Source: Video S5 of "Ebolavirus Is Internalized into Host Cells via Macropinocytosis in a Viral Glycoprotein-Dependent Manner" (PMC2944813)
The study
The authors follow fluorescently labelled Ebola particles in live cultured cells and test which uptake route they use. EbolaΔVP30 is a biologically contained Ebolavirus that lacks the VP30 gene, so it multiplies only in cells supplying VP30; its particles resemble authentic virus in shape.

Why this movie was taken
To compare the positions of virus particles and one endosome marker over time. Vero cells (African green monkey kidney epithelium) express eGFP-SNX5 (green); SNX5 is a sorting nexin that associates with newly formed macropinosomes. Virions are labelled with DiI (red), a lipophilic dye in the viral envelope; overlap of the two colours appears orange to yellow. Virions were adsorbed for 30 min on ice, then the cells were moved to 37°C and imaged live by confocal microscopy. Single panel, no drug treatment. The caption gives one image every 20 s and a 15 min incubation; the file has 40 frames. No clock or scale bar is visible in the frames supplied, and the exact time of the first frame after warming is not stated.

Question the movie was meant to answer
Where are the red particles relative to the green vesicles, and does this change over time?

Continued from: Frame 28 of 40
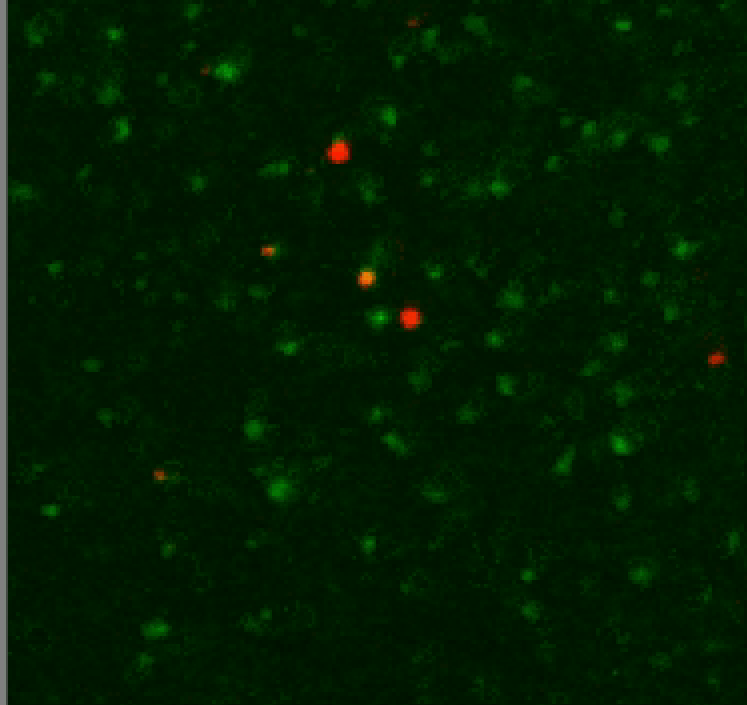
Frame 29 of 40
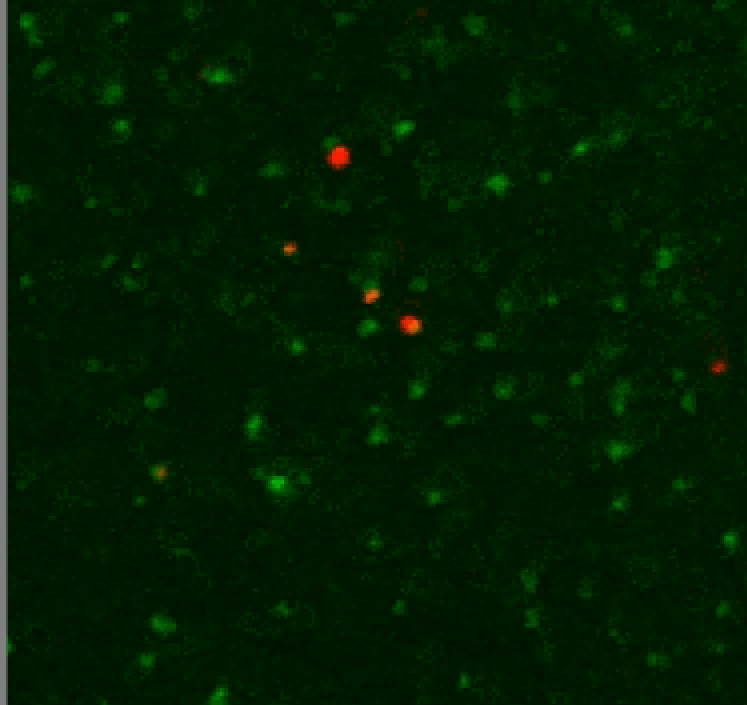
The lower central virion, bare in the last images, now shows SNX5 on part of its surface. The SNX5 lies on the side away from the long-watched neighbour, whose gap widens, so that vesicle is unlikely to have delivered it. SNX5 may be assembling on one patch of the virion's carrier, or a vesicle may have arrived from above or below; one image cannot say which.

The upper central virion moves well beyond the small shift shared by the brightest and lower central particles. It keeps mixed signal, but SNX5 is weaker relative to DiI and a separate SNX5 patch lies behind it. The carrier may be leaving or shedding SNX5 membrane, so merger is less secure than I suggested.

Meanwhile the small central virion makes a long step across the shared drift as a compact mixed spot, and SNX5 coincides better with the dim peripheral virion's DiI. The earlier loosening of both was therefore temporary. The brightest virion only abuts SNX5.

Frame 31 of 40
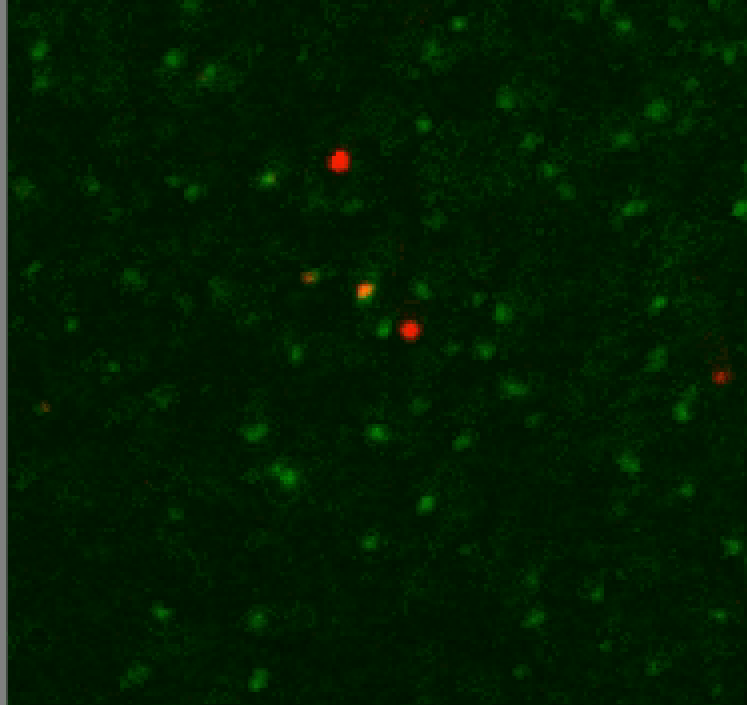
The upper central virion regains SNX5 membrane, reversing my suggestion that its carrier was shedding it. Over 40 s the separate SNX5 patch behind it disappears while SNX5 increases on the particle, ending as strong mixed signal with SNX5 extending beyond the DiI on opposite sides. The patch probably joined the virion's carrier or wrapped it, making this again the best candidate for an SNX5-positive compartment, though one plane cannot show enclosure.

The lower central virion loses its SNX5 within 20 s, so that signal was probably a passing vesicle rather than coat assembly. Its long-watched neighbour approaches again, but a narrow gap remains, and the brightest virion is now clear of SNX5.

The small central virion pauses, then leaves in a burst about twice as long as its previous long step and turned to a new heading, with SNX5 to one side. The dim peripheral virion's SNX5 also slips to one side before the particle leaves its site; a faint spot much nearer the edge could be the same virion after a fast run, or another one.

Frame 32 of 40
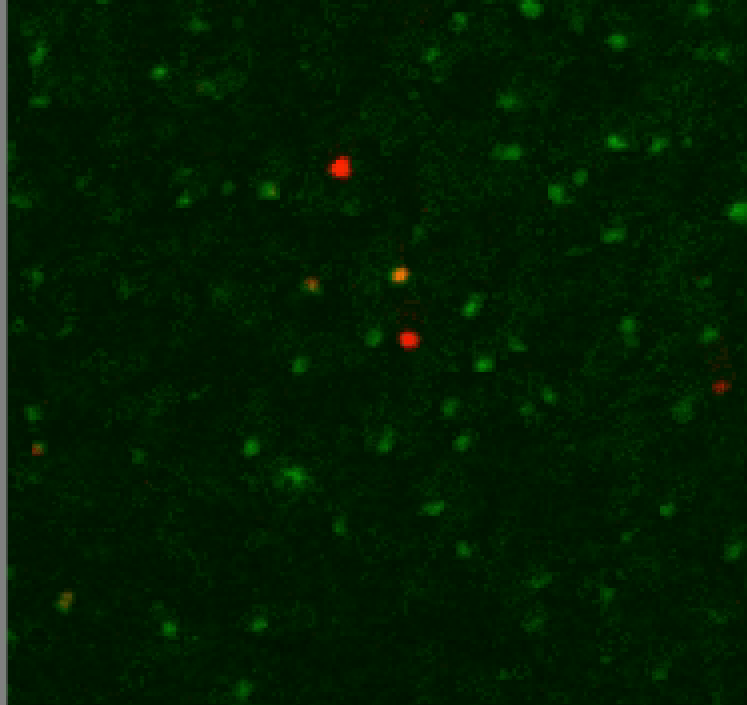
The upper central virion makes a long step with its SNX5 membrane, the strongest support so far that the two share one carrier. In 20 s it runs obliquely against the small shift shared by the brightest, lower central and far-edge virions, yet stays compact and mixed. The SNX5 that had extended beyond its DiI is gone: the carrier may have rounded up or pinched off tubules, or a neighbouring vesicle may have been left behind. A microtubule motor could drive so fast a step, but enclosure still cannot be shown.

The small central virion follows only the shared shift after its burst, with SNX5 now overlapping its DiI better. Near the edge of the view, a faint virion moves well beyond that shift and has SNX5 against one side, while another mixed spot appears farther along, either newly in focus or newly arrived.

The lower central virion's neighbour draws away again, further weakening docking, and the brightest virion remains bare. Uptake into SNX5 membrane is still uneven.

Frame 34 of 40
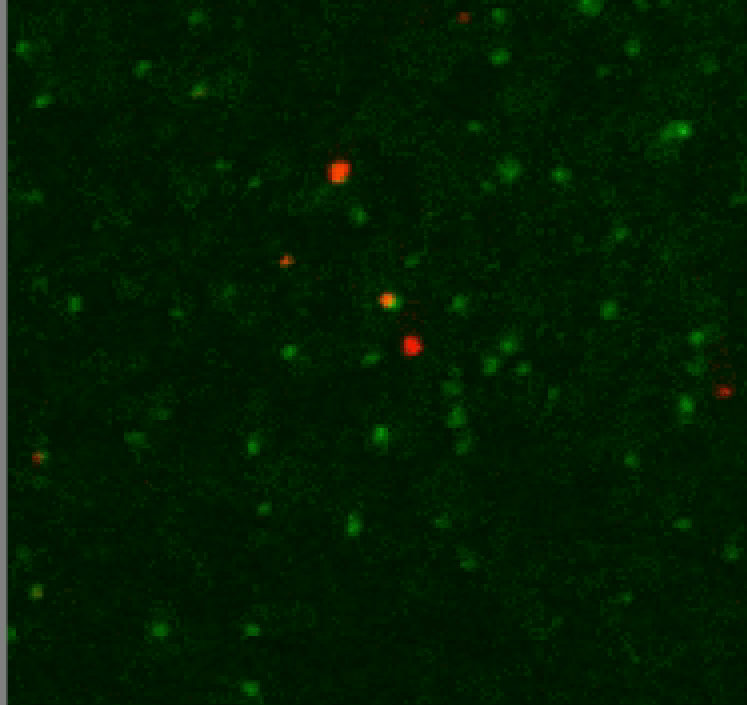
The brightest virion, bare through nearly all the movie, now shows SNX5 signal across most of its DiI spot. It has barely moved beyond the small shift it shares with the lower central and far-edge virions, so SNX5 seems to have reached it: its carrier may be recruiting SNX5 or meeting a vesicle, though one passing above or below would look the same in this single image.

The upper central virion makes two more steps in a consistent direction, well beyond that shift, and SNX5 goes with it. The SNX5 first surrounds much of the particle, then lies mainly on one side, which supports a shared carrier whose membrane is being rearranged, but not enclosure. The small central virion runs roughly at right angles to it and somewhat faster, with relatively weaker SNX5, so transport is independent and does not scale with the amount of SNX5.

The lower central virion stays bare, and an uncoated particle enters the field. Mixed signal persists on candidates near the edge, so entry remains asynchronous.

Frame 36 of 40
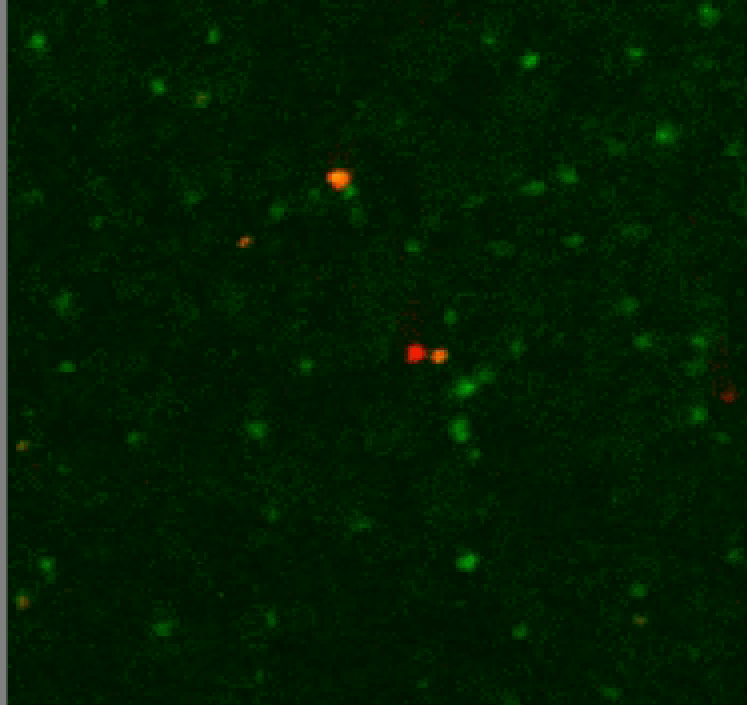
The brightest virion is now acquiring SNX5 membrane in earnest. Over three consecutive images its SNX5 rises from weak overlap to strong signal across most of the DiI spot, with a small SNX5 vesicle now touching its margin. It moves only with the shared drift, so SNX5 has come to it, either by recruitment onto its carrier or by vesicles fusing with it. Such persistence makes a passing vesicle less likely, though enclosure is still unproven.

The upper central virion runs to one side of the lower central virion, then appears on the other 20 s later, probably passing above or below it. Its SNX5 goes with it, first as a cap and then as a compact mixed spot, while the lower central virion stays bare. Close passage alone therefore does not transfer detectable SNX5, and the two are probably in separate carriers or at different depths.

The small central virion pauses, then makes a long step with its mixed signal intact. Two mixed edge particles also persist, but the far-edge virion remains bare.

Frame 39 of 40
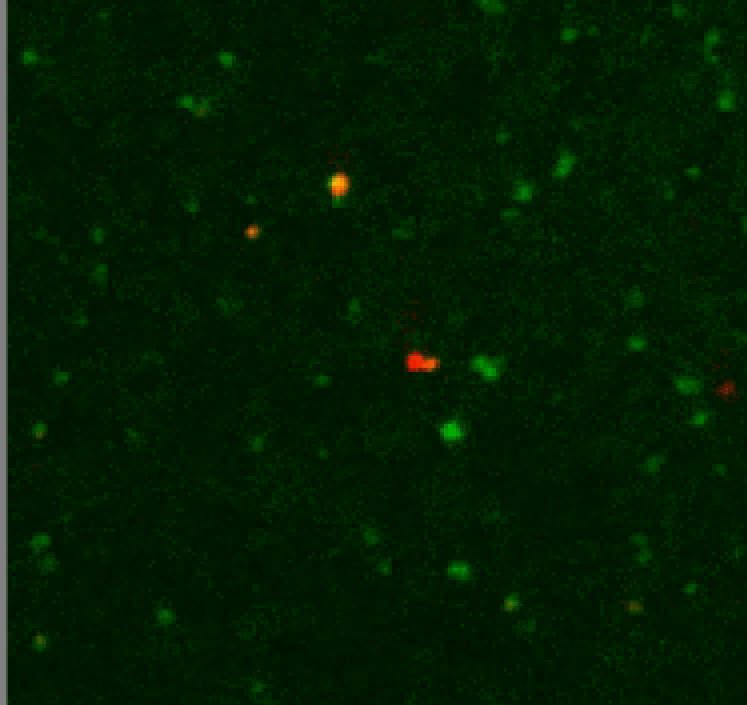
Most virions in view now carry SNX5 signal, whereas at the start most were bare, which fits gradual, asynchronous entry into SNX5-positive compartments. The brightest virion supports this best: it barely moves, yet its SNX5 rises further relative to DiI and stays high for 60 s, with a small SNX5 vesicle held at its margin. Its carrier is probably still gaining SNX5 by recruitment or vesicle fusion, though one plane cannot show enclosure.

The upper central virion moves out with SNX5 on its outer side, then returns over two steps until it touches the lower central virion. Its SNX5 weakens relative to DiI, and the lower central virion stays bare, so this could be contact between separate carriers or overlap in depth.

The small central virion's SNX5 dips and recovers. Several mixed peripheral particles are present, but some drop out between images, so their identities are uncertain. The far-edge virion remains bare.

Below the central pair, an elongated SNX5 endosome with a faint extension becomes one compact spot, perhaps by tubule retraction or scission.

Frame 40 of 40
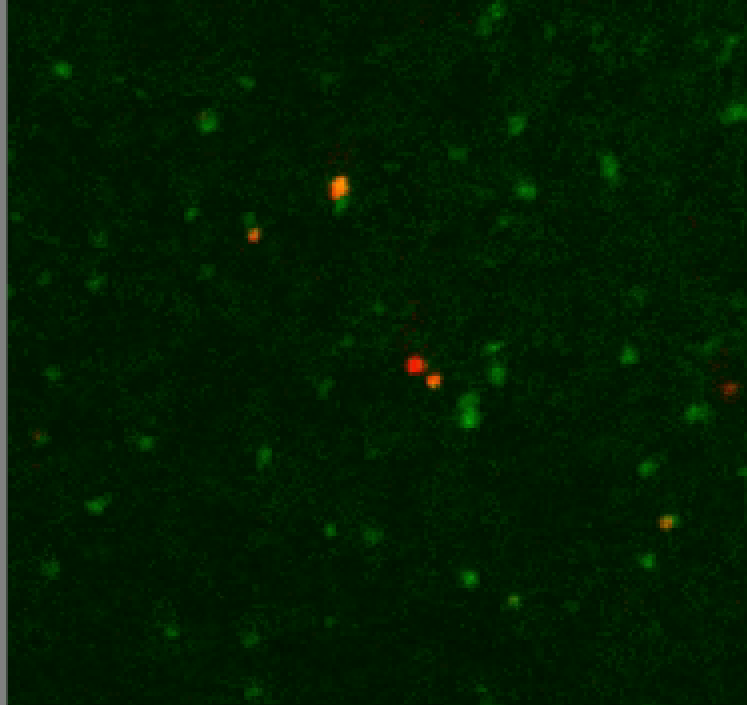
The upper central virion shifts off the side of the lower central one within 20 s, leaving two distinct DiI spots still close together, so their contact was probably two separate carriers touching or overlapping in depth. It moves well beyond the small shift shared by its neighbours and takes its SNX5 signal along, while the lower central virion stays largely bare.

The brightest virion keeps its SNX5, but the signal falls slightly relative to DiI and the attached vesicle sits more to one side, so its gain is not strictly progressive. The small central virion stays mixed with little change. Toward the edge of the view, a mixed particle disappears and a stronger one appears some distance away, either a fast run or a different virion coming into focus.

Over the whole movie, virions go from mostly bare to mostly SNX5-associated, at different times and often reversibly. Joint movement best supports residence in SNX5-positive compartments, probably macropinosomes or early endosomes. One optical plane cannot prove enclosure, and nothing here shows viral membrane fusion.

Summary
SNX5 is recruited to curved, phosphoinositide-rich membrane, directly or through its SNX1/SNX2 partners, and marks macropinosomes and early endosomes; in other work it also gathers on ruffling plasma membrane before a macropinosome closes [PMC2576169]. Ebola virions must reach an endosome before their glycoprotein can fuse membranes. Counting from the first image, whose time after warming is unknown, virions began largely bare among many SNX5 vesicles (0 min). Over the first 5 min they moved independently, and most contacts with SNX5 were brief. An edge virion then moved together with SNX5 (5 min), and the small central virion kept its overlap from about the same time, strengthening by 5 min 40 s. The upper central virion met SNX5 at about 7 min 40 s and carried strong signal through long steps after 10 min. The brightest particle, bare at 10 min, gained SNX5 almost in place from 11 min. By 13 min most virions carried SNX5, while the lower central and far-edge ones did not.

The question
Largely answered for position, not for enclosure. DiI spots lying on the brightest 5% of the SNX5 image rise from 17% in the first eight images to 77% in the last eight, where random placement gives 5%; the same few particles are counted repeatedly. SNX5 puncta become fewer late in the movie, so crowding does not explain the rise. The same measure shows no rise in the study's movies of influenza virions with SNX5 (0–16%), or of Ebola particles with clathrin or caveolin (0–6%). The strongest evidence within this movie is joint movement (frames 16, 32–34 and 36) and persistent gain by the brightest particle (frames 34–40). That particle was equally bright in DiI while bare, and the lower central virion stays bare beside mixed ones, so bleed-through is not the cause. Frames 21–23 show apparent entry that ends in separation. With no inhibitor or second marker, the movie cannot separate macropinosomes from other SNX5-positive membranes, including ruffles not yet closed.

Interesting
1. The brightest, lower central and dim far-edge virions travel together between frames 16 and 23, far more than the SNX5 field. The brightest and lower central ones stay almost equally spaced for the rest of the movie. They may share a support such as the cell surface or cortex. The brightest then gains SNX5 (frames 34–40) without leaving that common motion. The co-movement and gain are fairly certain, the support and mechanism are not: SNX5 may be recruited to a nascent or existing carrier, or vesicles may fuse with it. Fast volumetric imaging with a plasma-membrane marker and a fluid-phase dextran loaded beforehand and washed out could help: dextran should arrive only with fusion.

2. SNX5 association often weakens or returns within 20–60 s, as on the upper central virion (frames 28–31). Carriers may cycle between coated and uncoated domains, or vesicles may dock briefly. I am moderately sure of the fluctuation, but focus contributes. Volumetric imaging with a second endosomal membrane marker would test whether the carrier persists while SNX5 changes.

3. Some virions make long runs with little or no visible SNX5 (frames 19–21), so motility may precede SNX5 acquisition. They could be in SNX5-negative carriers or on the surface. I am fairly sure of the motion but not its location. A membrane-impermeant quencher effective on DiI, with nocodazole or actin inhibitors, could distinguish these.

